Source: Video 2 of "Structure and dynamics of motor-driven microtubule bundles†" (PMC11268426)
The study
The authors mix purified, GMPcPP-stabilised microtubules (bovine brain tubulin) with the molecular motor kinesin-14 (Xenopus XCTK2) and ATP, with no cells present. They vary the depletant polyethylene glycol (PEG, 35 kDa), which produces an effective attraction between microtubules, and study the motion and internal structure of the bundles.

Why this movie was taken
It is part of the basic description of the large-scale behaviour of the material. It shows a sample without PEG first (label "0% PEG"), then one with 1% PEG. Grey is fluorescent microtubules (Alexa 647 on 3% of tubulin); yellow is sparse individual tracer microtubules (Alexa 488, about 1 in 10 000). Samples are in sealed flow chambers about 80-100 µm high; imaging is probably confocal, but the text does not say so for this movie. One field is shown at a time, with a printed clock in seconds (0 s in the first frame, 900 s in the last); it may restart for the second sample. Scale bar 50 µm.

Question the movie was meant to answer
How do kinesin-14-driven microtubule bundles move and change shape over minutes, and does this differ with and without PEG?

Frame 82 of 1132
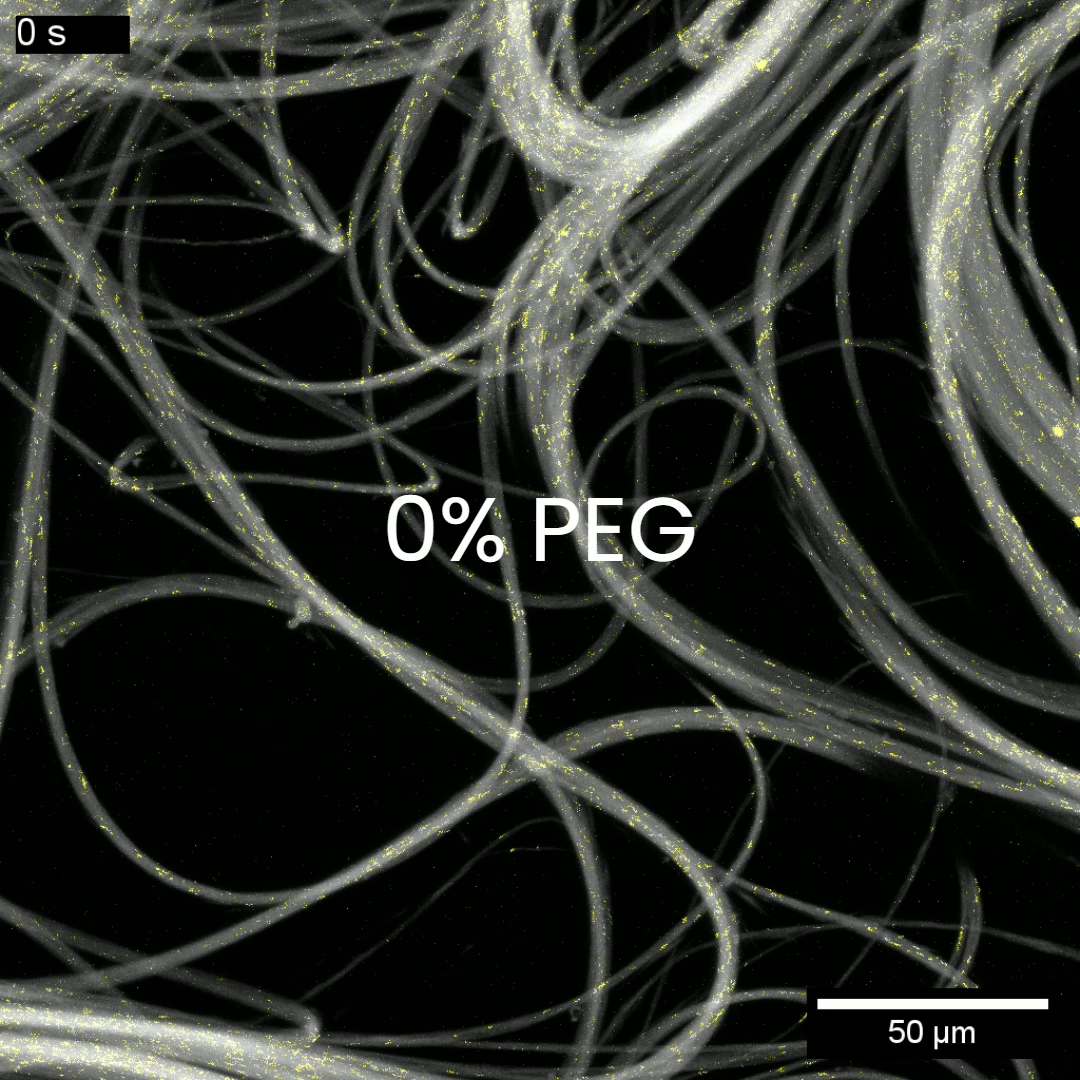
This is a cell-free active network: purified microtubules, locked by GMPcPP so that they neither grow nor shrink, plus the motor kinesin-14 and ATP. XCTK2 binds one microtubule through its tail and pulls on another with its paired heads, which step toward the minus end but do not walk far as single motors (PMC6037785), so it both crosslinks and slides filaments. From other work, it drives antiparallel neighbours past each other, while parallel neighbours tend to stay locked together. The human homologue bundles and slides GMPcPP microtubules without focusing them into asters unless free tubulin is added (PMC6037785). Because the filaments are stable, any later change in bundle shape or length should come mainly from sliding, bending, merging or splitting, not polymerisation. The comparison asks how this behaviour changes when PEG adds a depletion attraction.

Here, with no PEG, the microtubules have already assembled into bundles, so motor crosslinking is probably enough to hold them together. Nearly all the labelled tubulin lies in bundles, with dark, nearly empty solution between them. Bundles range from thin strands to cables over 10 µm wide that branch, join and fray at their edges. Tracer microtubules lie mostly along the bundle axes, indicating internal alignment, but not their polarity. Broad arcs, loops and tight hairpins suggest that the bundles are flexible and possibly buckled by motor stress, although a single frame cannot show motion.

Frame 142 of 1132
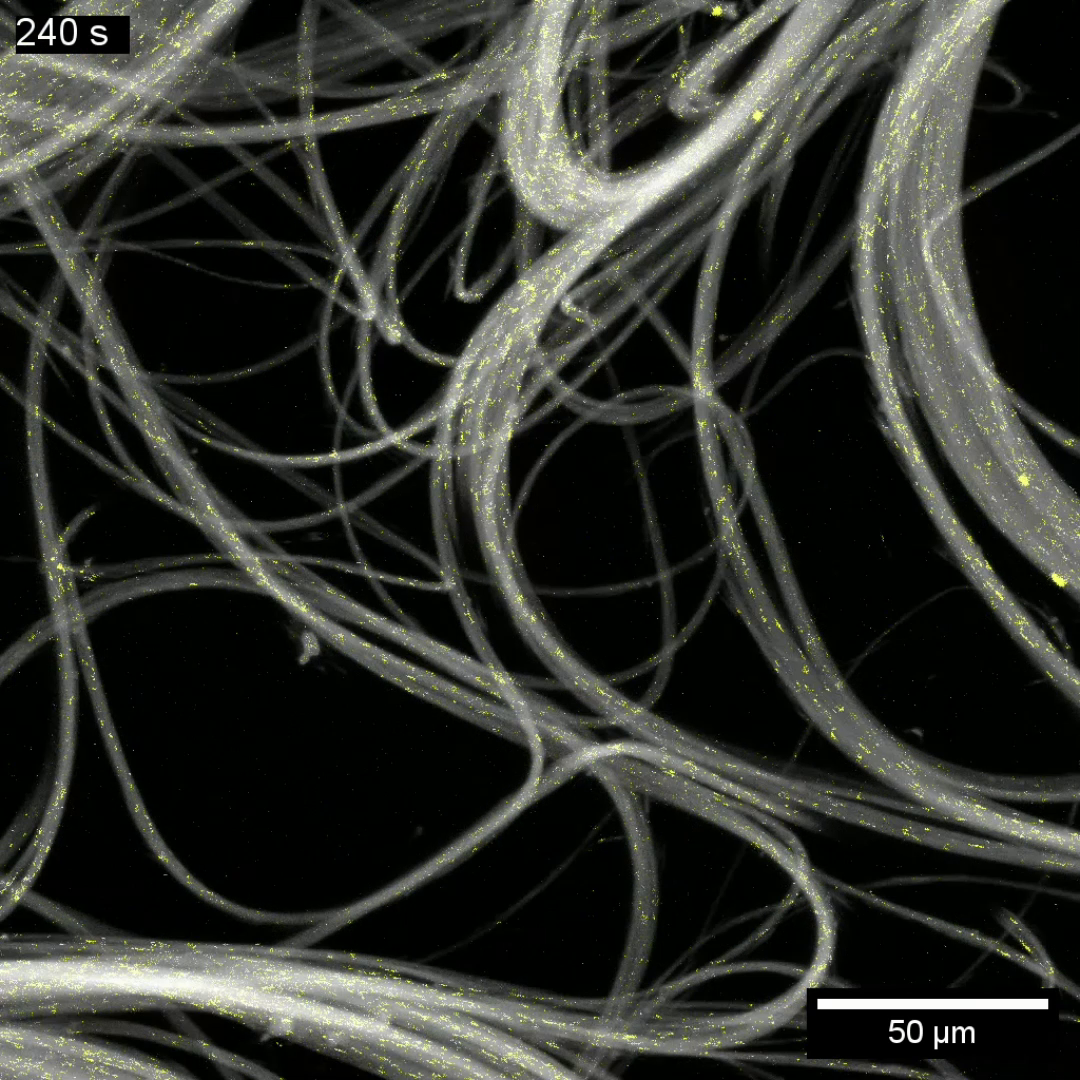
The network is active without PEG: motors remodel it slowly, and bundles bend, shift and rearrange while mostly staying intact. Bundles move in different directions. The wide cable along one side swings inward by roughly 15 µm, a curved bundle below the central crossing bows outward by about 20 µm toward that side, and the thick cable beneath them rises. Uniform drift cannot explain such opposing movements, though flow or pulling from material outside the field could add to them. Peak displacement is about 5–6 µm per minute, and the frame midway shows the same shifts already under way.

The central S-bend deepens and hairpin tips advance by about 14–23 µm. This fits the earlier buckling idea: antiparallel sliding probably extends bundles, which bend when their ends are held by the network. One cable has also separated partway along its length into two strands, so its lateral cohesion is probably weak, unless the two merely overlapped in depth. Tracers stay mostly aligned with the bundle axes, but their individual sliding cannot be followed at this interval.

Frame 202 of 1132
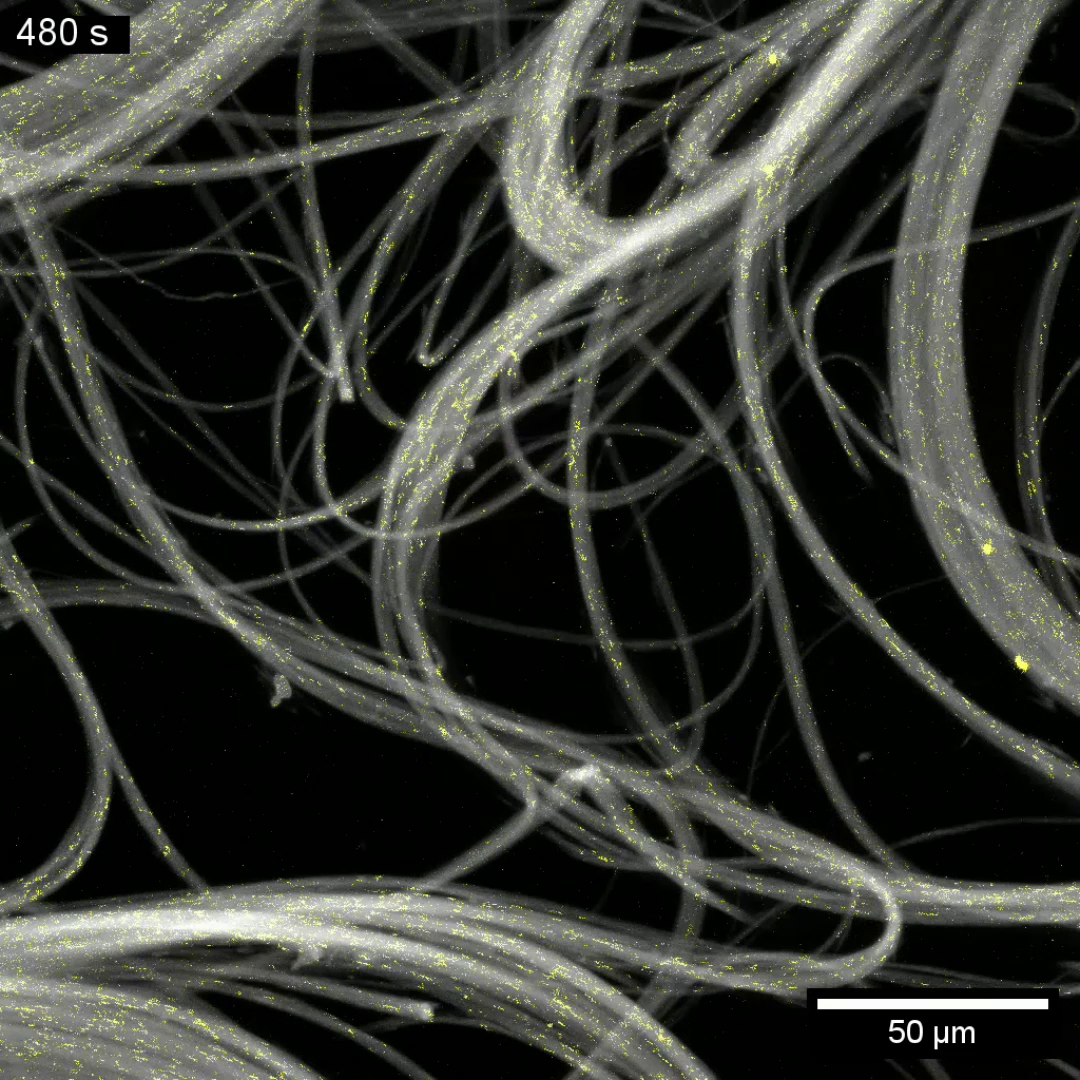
The motors keep driving the network at a steady pace, with no sign of relaxation: bundles move up to about 25 µm in these four minutes, in continuing opposed directions. The strand that had begun to split from the wide cable now peels away over most of its visible length, opening a gap of 25 µm or more. If motors did crosslink this strand to the cable, they held it only weakly, so that without PEG's attraction a split could spread once network stresses pulled the strands apart; strands that only overlapped in depth would separate in the same way.

Two bright tracer clumps on the wide cable travel about 17–20 µm, largely along its axis, and their separation grows from about 23 to 26 µm. That is what antiparallel sliding would produce, though tilt in depth could contribute. The S-bend bulges about 13 µm further, a hairpin advances about 15 µm, and rounded bends beside the central crossing sharpen into kinks, supporting buckling under confinement. The lower cable rises across a slack loop; whether they fuse or merely overlap in depth is unclear.

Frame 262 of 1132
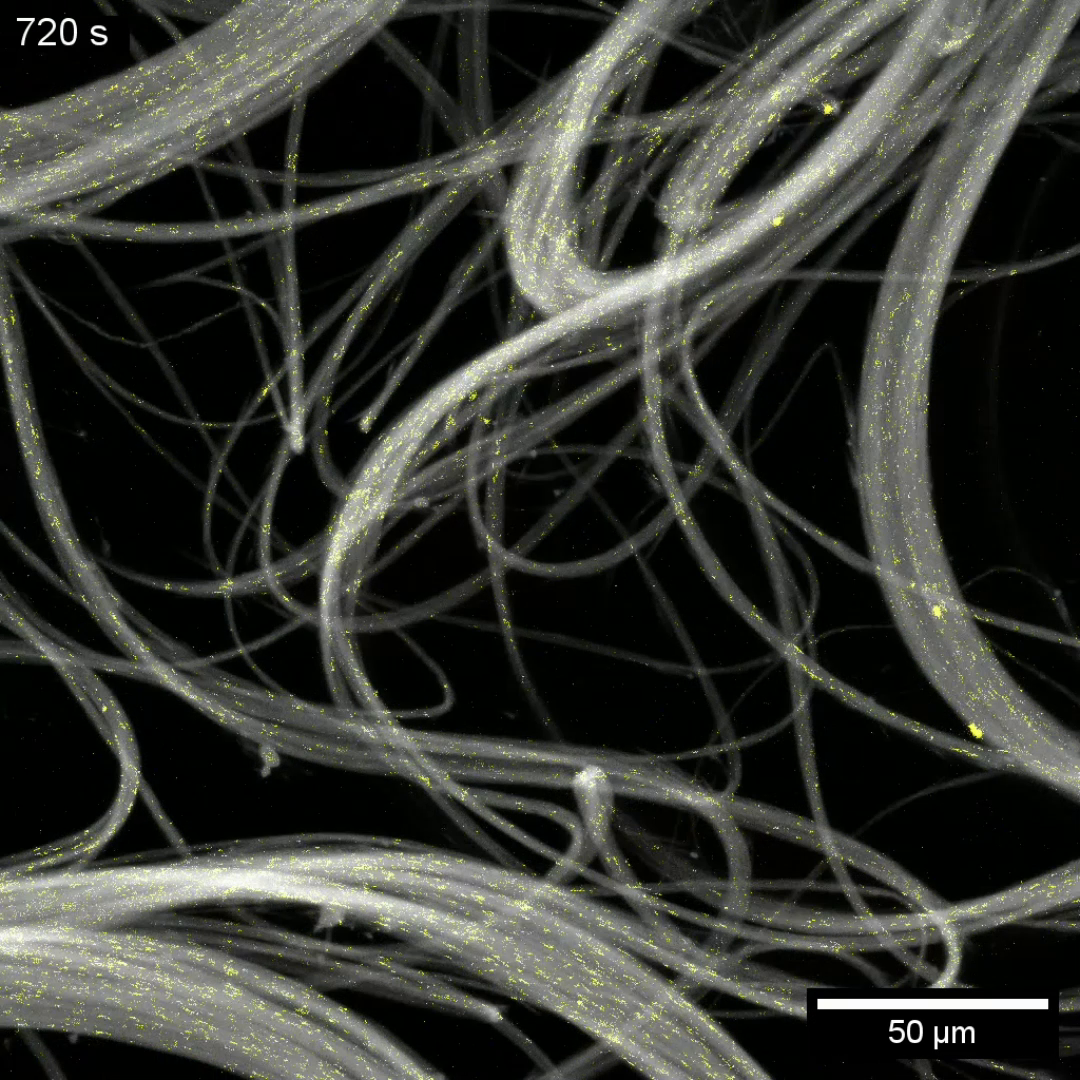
The motors keep extending and bending the network without slowing: most bundles move about 10–28 µm in four minutes, in both halves of the interval. Two hairpin tips advance a further 15–20 µm, as expected if sliding keeps lengthening bundles that have nowhere to go but into folds. The S-bend bulges about 12 µm more. A thin loop appears on its inner side, its tip staying nearly in place as the main bend moves away, so this strand has probably been left behind by splitting.

The peeled strand now stands over 40 µm from the wide cable midway, yet its far end meets that cable again. Re-bundling would fit motors crosslinking whatever they touch, but overlap in depth is possible. Clumps on the wide cable move another 17–18 µm, mainly along its axis, and separate only from 26 to 28 µm, so most of this is transport of the whole cable; internal extension is modest. The lower cable and the slanting bundle above it converge, roughly halving the void.

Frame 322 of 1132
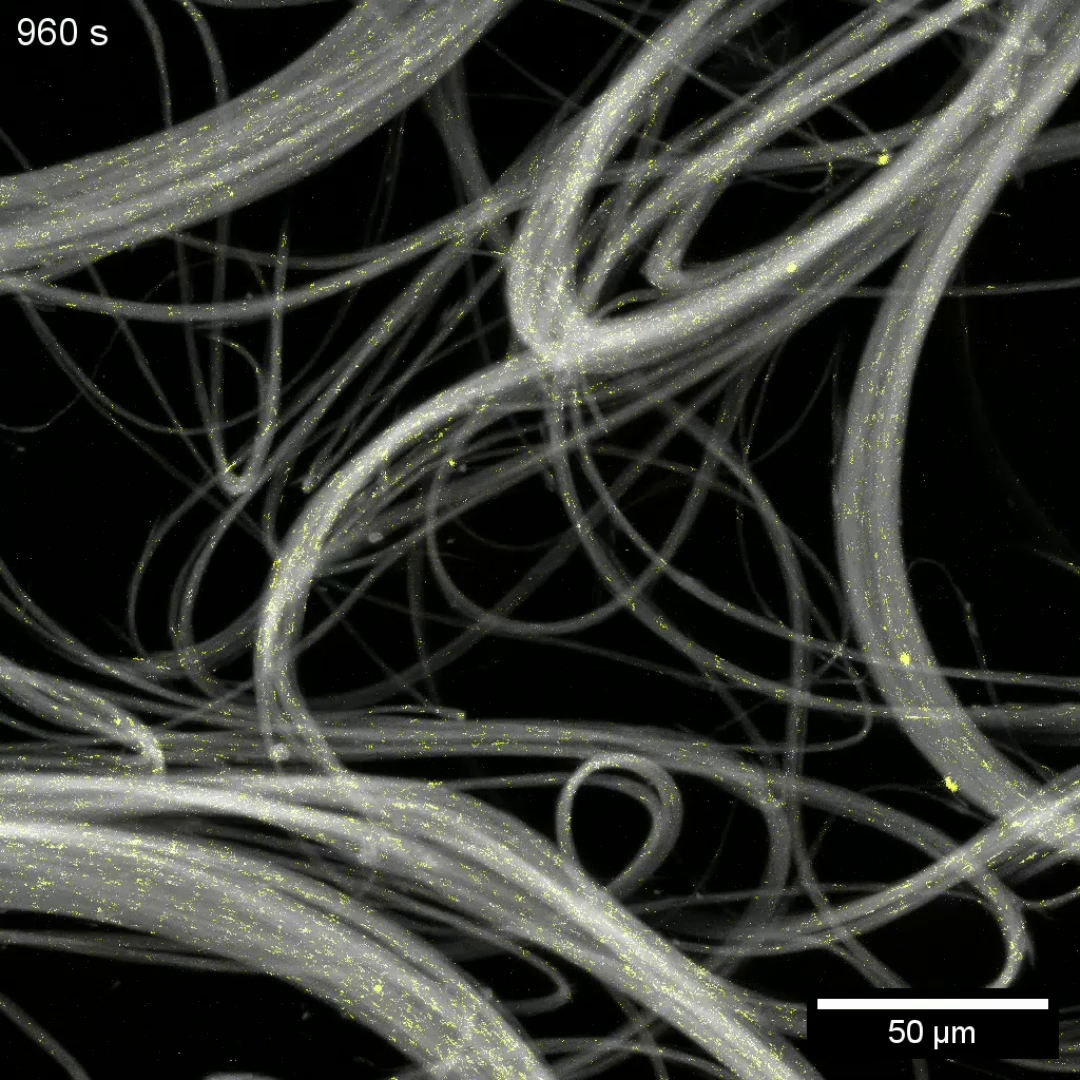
The motors keep working against a crowded network, so added bundle length probably continues to go into folds: the S-bend bulges another 14 µm or so, hairpin tips advance about 13–18 µm, and one small hairpin sharpens into a kink. Above the lower cable, a folded strand opens into a loop about 25 µm wide, consistent with feeding in of length, although it may also have turned from edge-on to face-on.

The lower cable rises about 20 µm over both halves of the interval. It overruns the slack loop and nearly closes the void on that side, but proximity alone does not show fusion. The clumps on the wide cable move about 12 µm, while their separation grows only from 28 to 29–30 µm, again mostly whole-cable transport.

The peeled strand's gap now exceeds 50 µm midway. Its far end appears to cross the wide cable and continue beyond, with tracers running across the cable's axis, which weakens the earlier re-bundling reading.

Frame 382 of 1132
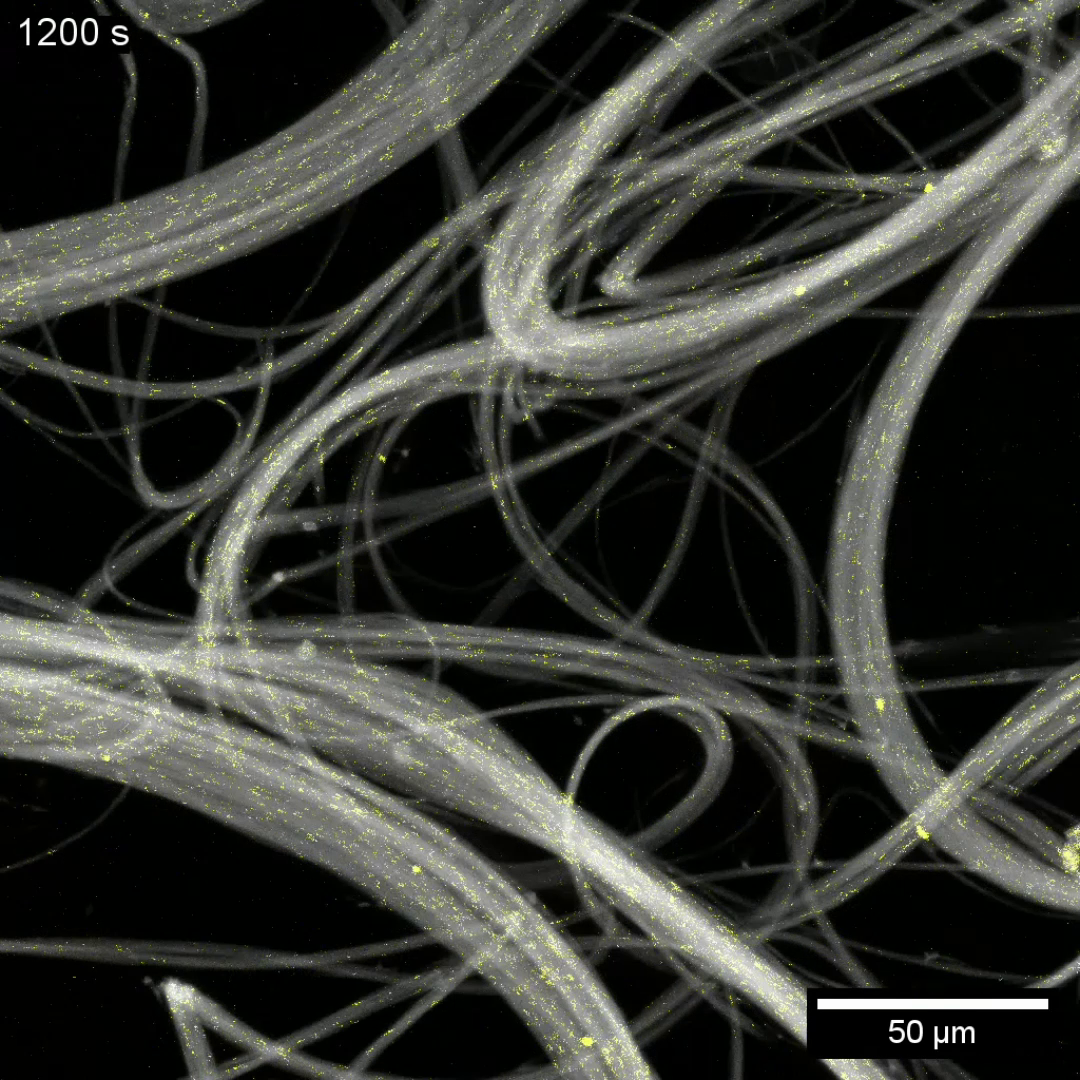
The motors are still remodelling the network, and transport speeds up locally: the lower cables rise about 34 µm at one end, nearly equally in each half of the interval, while the broad upper cable descends about 12 µm toward them. Forces from connected material outside the field probably add to local sliding.

The overrun bundles do not fuse visibly. The S-bend's lower end and a curved strand remain traceable across the rising cables, with tracers at an angle to the cable axis, so these bundles probably overlap at different depths. That favours overlap where earlier notes left fusion open.

The loop above the lower cable widens steadily from about 26 to 35 µm, supporting feeding in of length. One hairpin rounds into an open loop as it advances about 16 µm; another stays sharp and advances 10 µm. The clumps on the wide cable move about 12 µm but stay 29 µm apart, so no extension is detectable between them.

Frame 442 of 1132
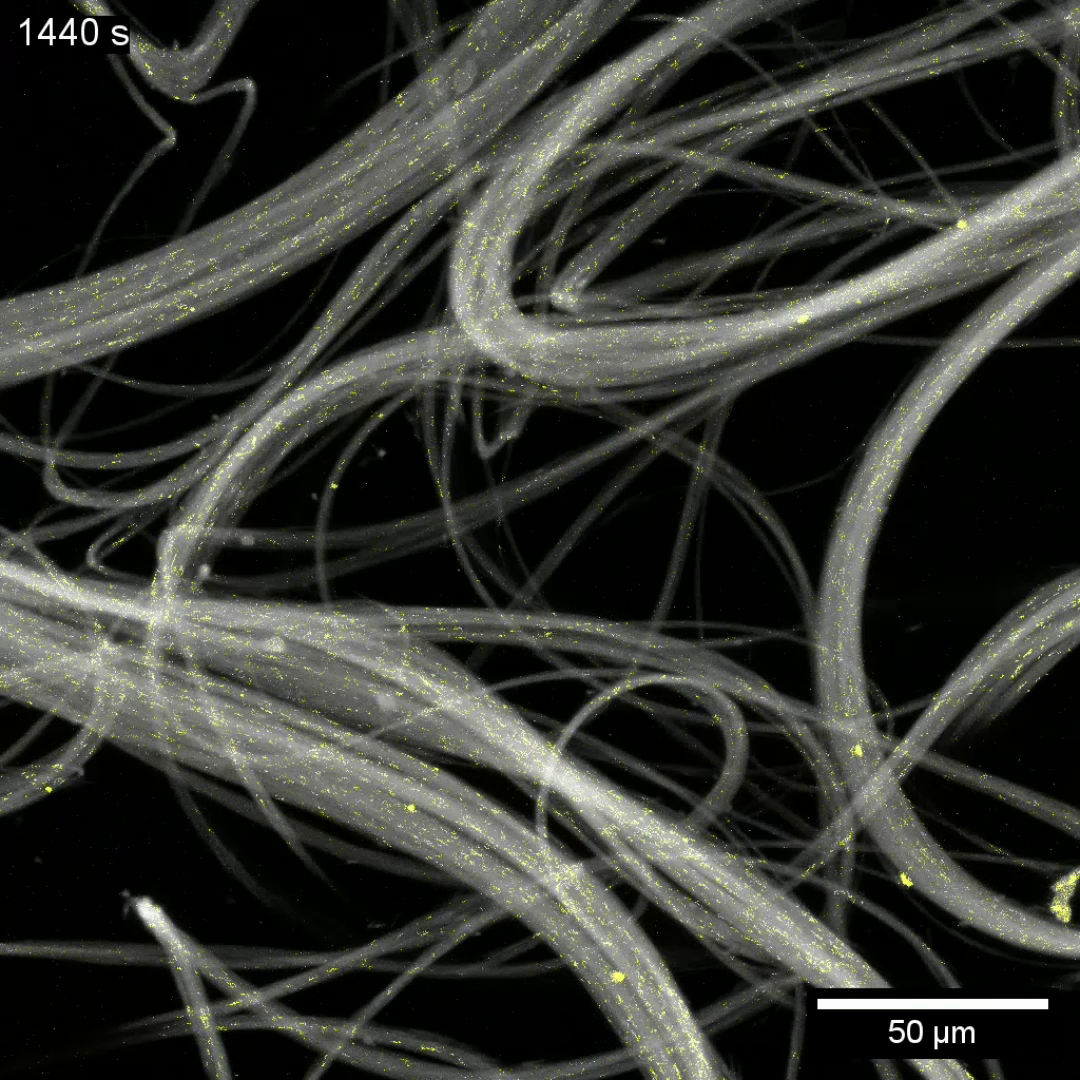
The motors now show their clearest sign of internal extension: two tracer clumps on the lower cable move from about 52 to 55 to 58 µm apart, roughly 10% in four minutes, mostly along its axis. Antiparallel sliding would produce this, although shear between strands or changing depth could contribute. The clumps on the wide cable move about 11 µm with no measurable gain in separation, so extension is uneven between bundles, perhaps reflecting different polarity mixes or mechanical loads.

The loop widens from about 35 to 45 µm, again consistent with fed-in length. Below the lower cables, a bright V-shaped tip where two bundle arms meet advances about 20 µm, while its arms close from roughly 45° to 25° and lie side by side near the tip. Motors zipping the two arms of a fold together would do this, although the fold may also be turning. A fold descends about 16 µm beside the upper cable while thin strands near it bend into sharp kinks, suggesting compression or local pulling. Farther along, one lower cable broadens into strands with gaps between them, which looks like splaying under weak cohesion, unless it has simply turned face-on.

